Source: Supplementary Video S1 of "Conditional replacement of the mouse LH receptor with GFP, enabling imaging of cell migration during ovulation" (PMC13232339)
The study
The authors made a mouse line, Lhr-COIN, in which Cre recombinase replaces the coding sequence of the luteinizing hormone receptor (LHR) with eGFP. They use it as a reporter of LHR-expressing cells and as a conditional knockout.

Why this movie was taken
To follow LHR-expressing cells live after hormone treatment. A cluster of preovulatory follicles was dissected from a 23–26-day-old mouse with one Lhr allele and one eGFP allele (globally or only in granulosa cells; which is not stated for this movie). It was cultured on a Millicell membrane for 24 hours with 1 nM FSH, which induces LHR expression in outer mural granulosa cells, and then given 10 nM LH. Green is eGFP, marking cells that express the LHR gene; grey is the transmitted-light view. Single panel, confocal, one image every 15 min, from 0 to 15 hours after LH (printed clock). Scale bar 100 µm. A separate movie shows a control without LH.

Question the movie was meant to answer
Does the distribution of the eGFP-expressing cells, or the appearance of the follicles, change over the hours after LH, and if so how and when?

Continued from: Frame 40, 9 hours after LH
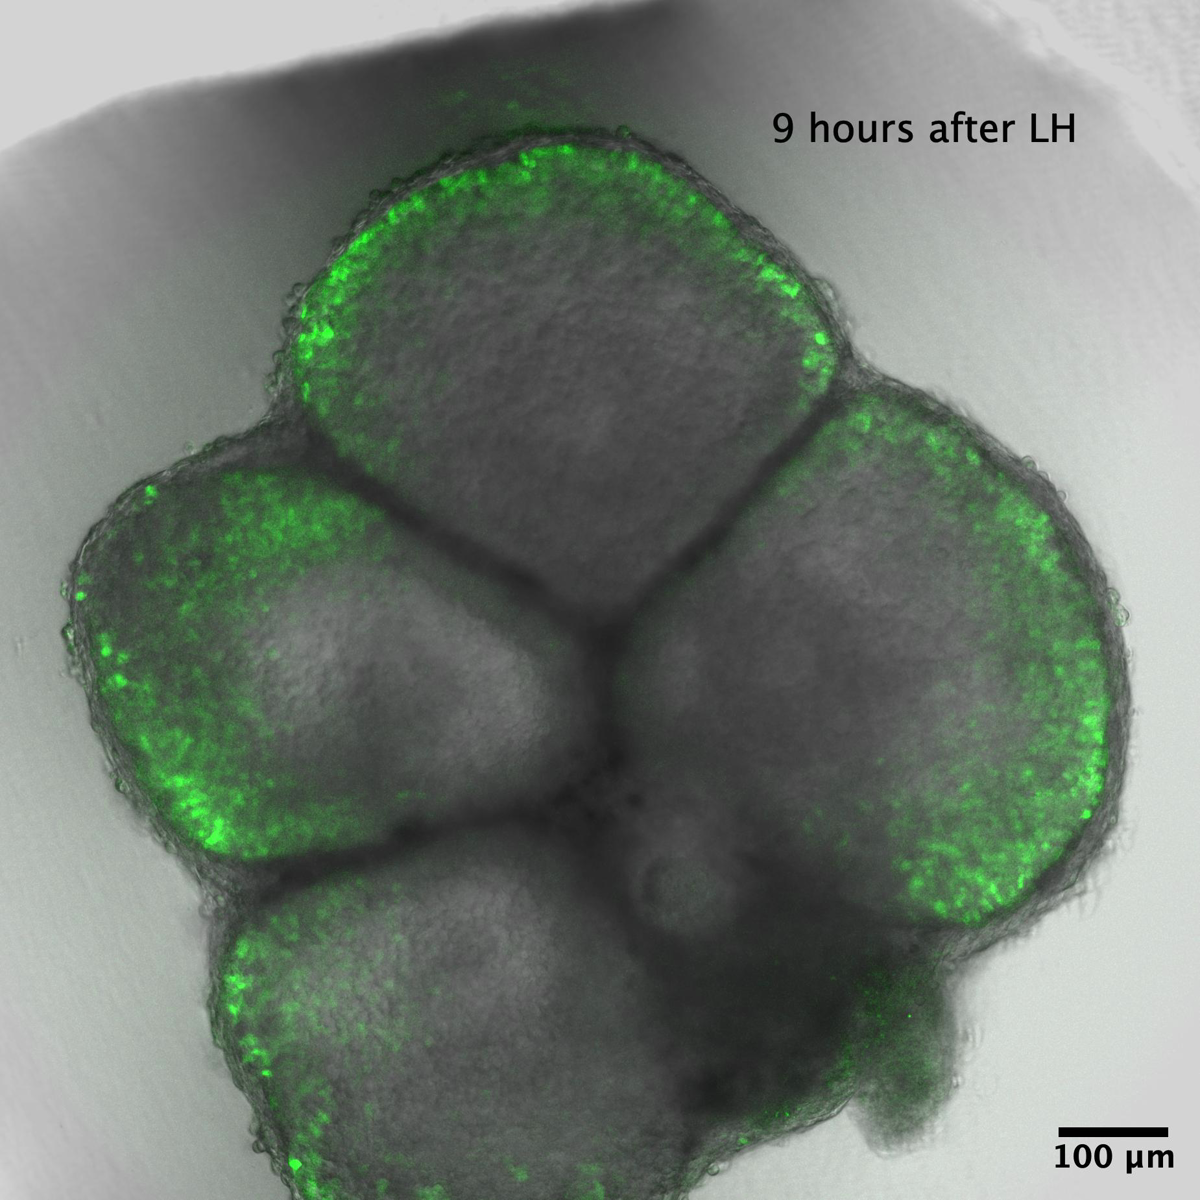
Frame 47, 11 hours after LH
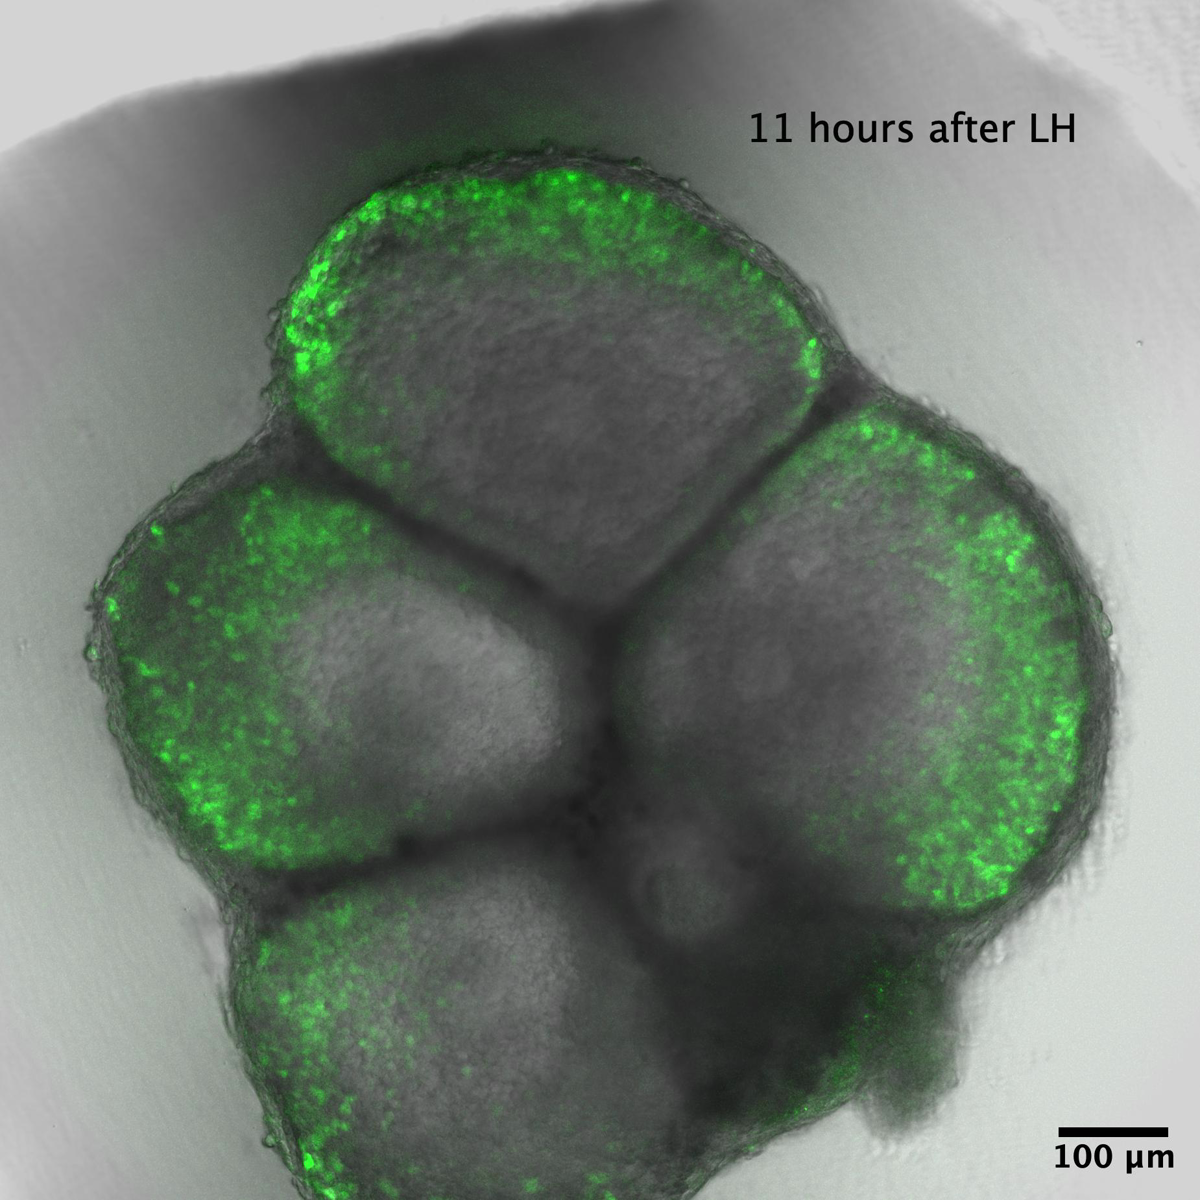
LHR-expressing cells are now spreading inward in all four follicles, and all four have begun to draw in. The uppermost follicle, peripheral until 9 hours, changes most after about 10 hours: along its outer arc the eGFP layer becomes roughly 40% deeper and breaks into separate round cells. The right follicle's layer becomes broader and more densely speckled, and labelled cells in the lowest follicle lie farther from the wall. The interiors remain largely unlabelled, so this is partial ingression.

The cluster narrows about 3–4%, and the uppermost follicle's outer surface sinks roughly 15 µm. In the right follicle, the unlabelled shell thickens by about 10 µm and the eGFP layer's outer edge becomes notched. Contractile cells of the theca probably squeeze the wall, though fluid loss could also shrink it. In other work, smooth muscle in the outer follicle drives contraction at this stage (PMC11567896). Compression alone could deepen the layer, as could a shifted optical section, but scattered inner cells favour some active movement.

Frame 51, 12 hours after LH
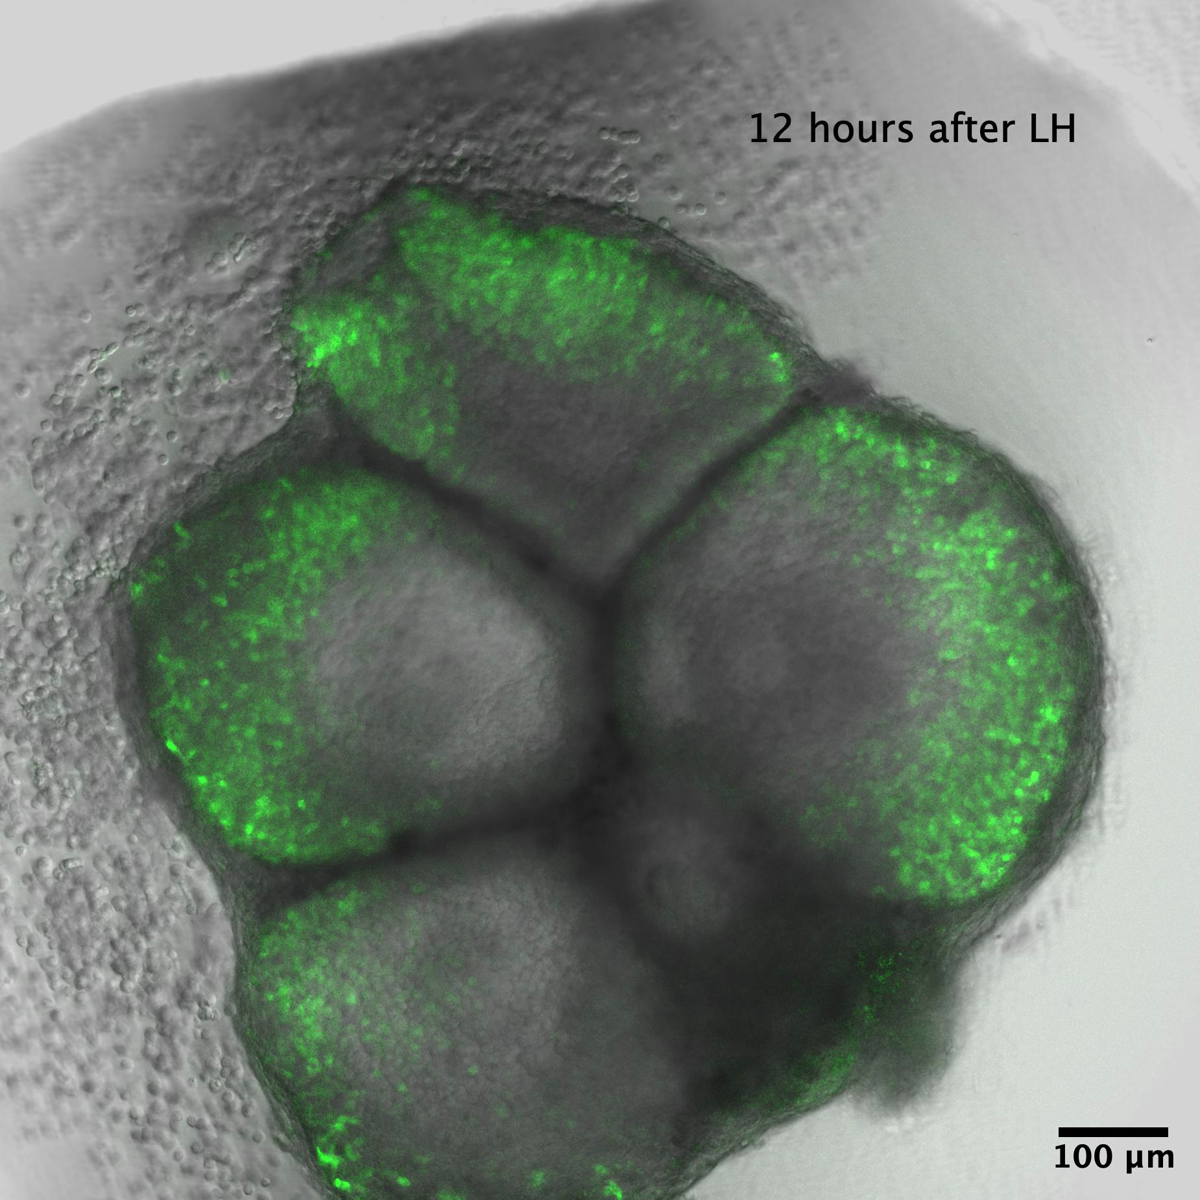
The uppermost follicle ruptures, and its largely unlabelled inner cells pour out: this is an ovulation-like release, and probably carries the oocyte with it. Before the main outflow, labelled cells along its left shoulder are stretched flat against a thinning wall. The first loose cells appear there about a quarter of an hour into the interval, and within the next 15 minutes they flood the surrounding medium. Unlabelled tissue bulges into the shoulder, splitting the eGFP layer into two masses that close in as the follicle collapses. A rounded granular mass then fills the shoulder, and by the end of the interval a sphere roughly 70 µm across lies among the loose cells outside, while no pale sphere is visible inside: probably the oocyte. Very few expelled cells carry eGFP, so LHR-expressing mural cells mostly stay behind; the outflow is probably inner granulosa and cumulus cells.

Proteolysis of the wall probably opened the weak point, with thecal contraction and internal pressure driving expulsion. Retained mural cells then pile into a deep, folded layer, so much of this follicle's deepening is now collapse, not migration. The leftmost follicle's outer edge also draws in roughly 15–20 µm, but no breach is visible; the right follicle stays closed while its labelled layer deepens a little further, and the lowest changes little.

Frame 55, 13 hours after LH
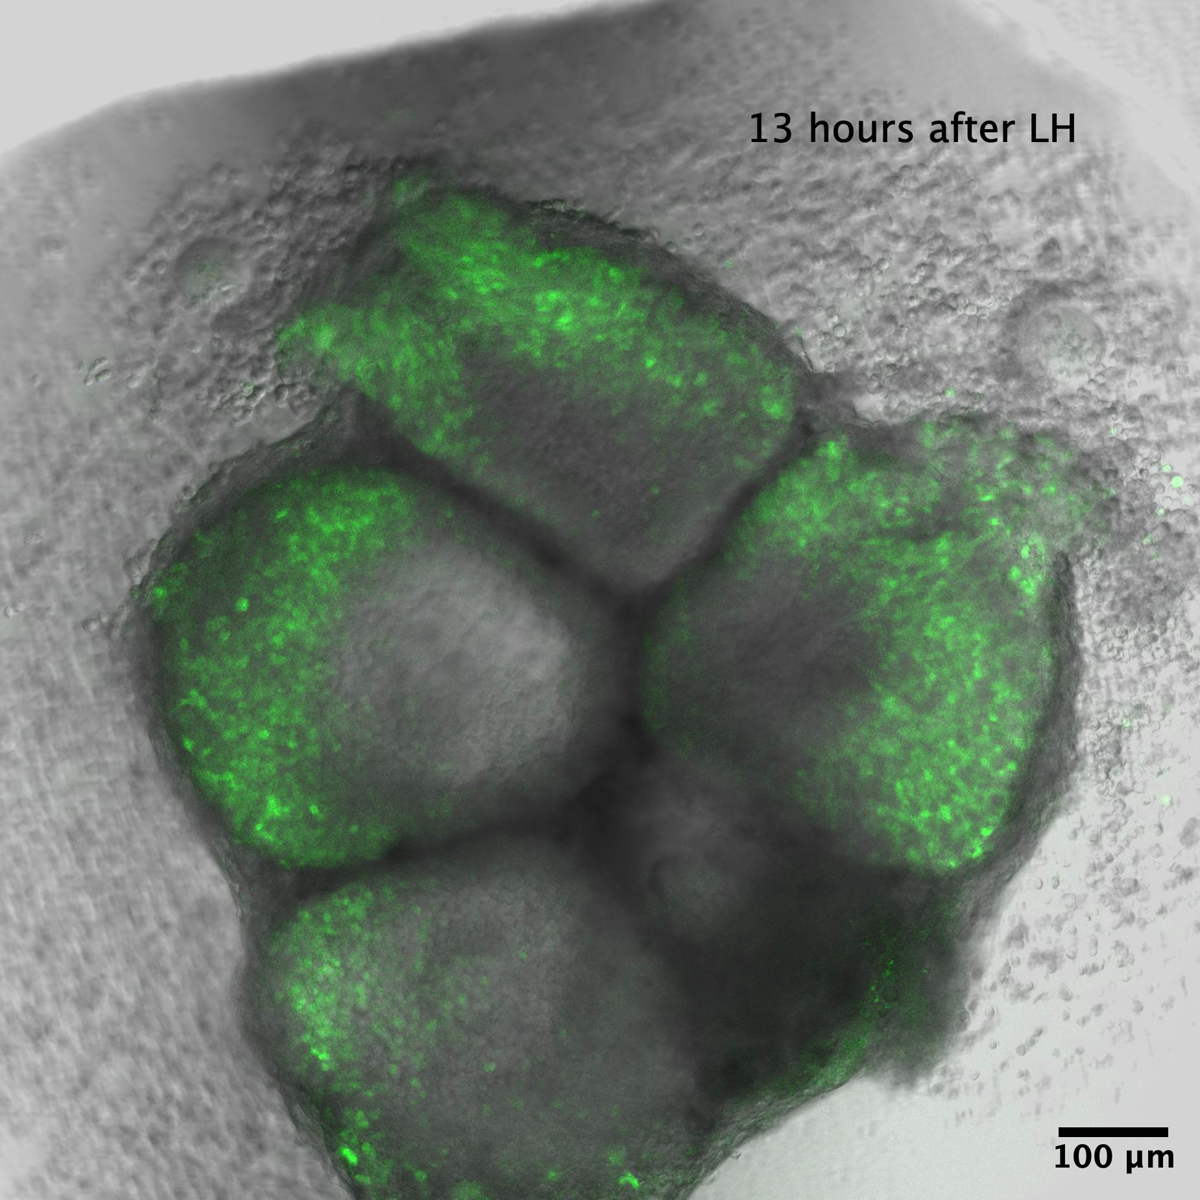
The right follicle now ovulates too, apparently expelling its oocyte. For the first half hour its outer wall changes little; then its upper shoulder bulges into a thin, translucent cap, and bright LHR-expressing cells there lie stretched along the wall. Within the next 15 minutes the cap gives way, loose cells flood out and the follicle shrinks. A sphere about 70–75 µm across appears outside, while the pale sphere inside vanishes: probably the oocyte, carried out with cumulus and inner granulosa cells. Only a few expelled cells carry eGFP. Most LHR-expressing cells stay, some protruding through the breach, while the rest crowd inward as a deeper layer as the cavity collapses.

The thin cap opposite a thick shell suggests local proteolytic weakening, with contraction elsewhere raising pressure; neither is measured here. In other work, apical thinning combined with contraction of the basal and lateral theca is thought to open the follicle (PMC13627737). Beside the uppermost follicle's breach the expelled oocyte-like sphere stays in place, and the retained labelled masses start to protrude. The leftmost follicle draws in slightly further but stays closed, as does the lowest, so rupture is staggered, about an hour and a half apart in these two follicles.

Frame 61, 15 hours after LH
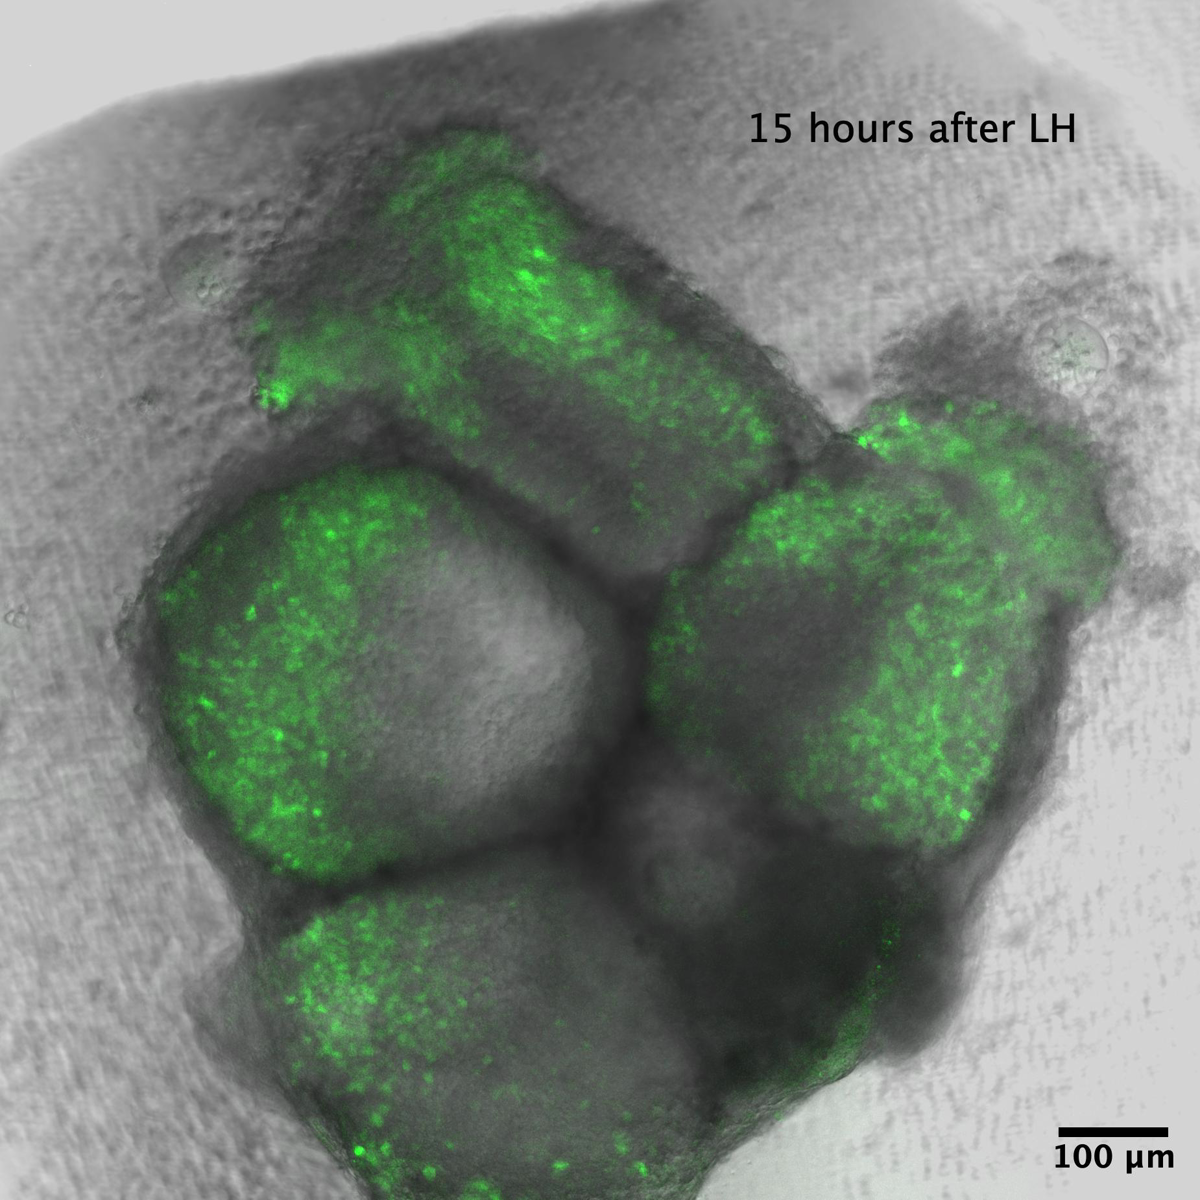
The two ruptured follicles keep squeezing tissue out, and LHR-expressing mural cells now follow the inner cells through the openings. In the right follicle, bright cells first bunch at the breach. Over roughly the next hour they merge into a smooth, cohesive cap bulging beyond the wall, with labelled cells continuous from inside to outside. The uppermost follicle narrows, and its two labelled masses extend past the rupture as separate lobes. Continued thecal contraction is probably pushing them out, though active spreading could contribute. Mural cells thus stay attached to one another, but many herniate.

Most loose cells blur out of focus within the first half hour, probably by settling onto the membrane, while others clump near the right follicle's expelled oocyte-like sphere. The faint signal on that sphere may be autofluorescence or attached cells.

The leftmost and lowest follicles remain visibly closed. Their labelled layers reach slightly farther inward, and the leftmost's upper layer stands off from its outer edge behind a thick unlabelled shell. These follicles have not collapsed, so this depth supports ingression, although their earlier drawing-in may have added to it. Luteinization cannot be judged from eGFP.

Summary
LH acts on receptors in the outer mural granulosa cells and, in other work, on the theca; relayed signals prepare oocyte, cumulus and wall for ovulation. At 0 hours, eGFP-marked LHR-expressing cells formed a peripheral, partly columnar layer. They stayed there through about 8 hours, becoming rounder from about 6 hours, while the follicles swelled, probably by fluid uptake and possibly by flattening. The uppermost follicle was about a quarter wider by 9 hours. Labelled cells began to spread inward between 8 and 10 hours in the leftmost, right and lowest follicles, and after about 10 hours in the uppermost, as follicles began drawing in. The uppermost follicle ruptured at about 11¾–12 hours, the right one at about 13¼–13½, releasing mostly unlabelled cells and probable oocytes. Proteolytic weakening and thecal contraction are likely causes, but neither was measured. By 15 hours, attached labelled cells bulged through the breaches; the other two follicles showed no rupture.

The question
Yes: both change. LHR-expressing cells go from a peripheral band (0 to about 8 hours) to cells scattered farther inward (9–10 hours), then a deep layer (12 hours). The right follicle is the best evidence. Its layer deepens by about a third between about 8 and 10 hours while the follicle is still at full size. At 12½ hours, still unruptured and about as wide as at 0 hours, its layer is about twice as deep, so collapse cannot explain it and compression is a poor explanation. The interiors stay largely unlabelled. Follicles swell, draw in, and two rupture. In the control cluster without LH, the two large follicles keep their labelled layer at the wall at nearly constant depth for 15 hours, do not swell clearly and do not rupture, which ties inward spread and ovulation to LH, though with one cluster each. The movie answers how and when clearly, but the cause only partly. Total eGFP signal in the right follicle's section more than doubles between about 8 and 13 hours, so one optical section cannot exclude plane shifts or new Lhr expression besides movement.

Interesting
1. Swelling gives way to drawing in at about 8–9½ hours, close to when labelled cells start inward and 3–4 hours before the ruptures. This could mean fluid-driven expansion followed by contraction; isolated mouse follicles also expand for 8 hours, then contract through smooth muscle and release the egg at about 12.6 hours (PMC11567896). I am confident of the sequence, less of the cause. Three-dimensional imaging of labelled cells with a Rho-kinase inhibitor would test whether ingression needs contraction.

2. Release is selective: inner cells pour out loose, while LHR-expressing cells stay connected and later herniate as smooth lobes. They may retain stronger adhesion to each other or the basal lamina. I am fairly sure of the pattern. Staining cadherin, laminin and hyaluronan before and after rupture would help; time-lapse with contraction blocked after rupture would separate squeezing from active spreading.

3. Both breaches open at outward-facing shoulders, and two follicles sharing the same medium stay closed. Local thinning, maturity or contact with neighbours might set site and timing. With two ruptures this is tentative. Isolated follicles, protease reporters and many clusters would test it.

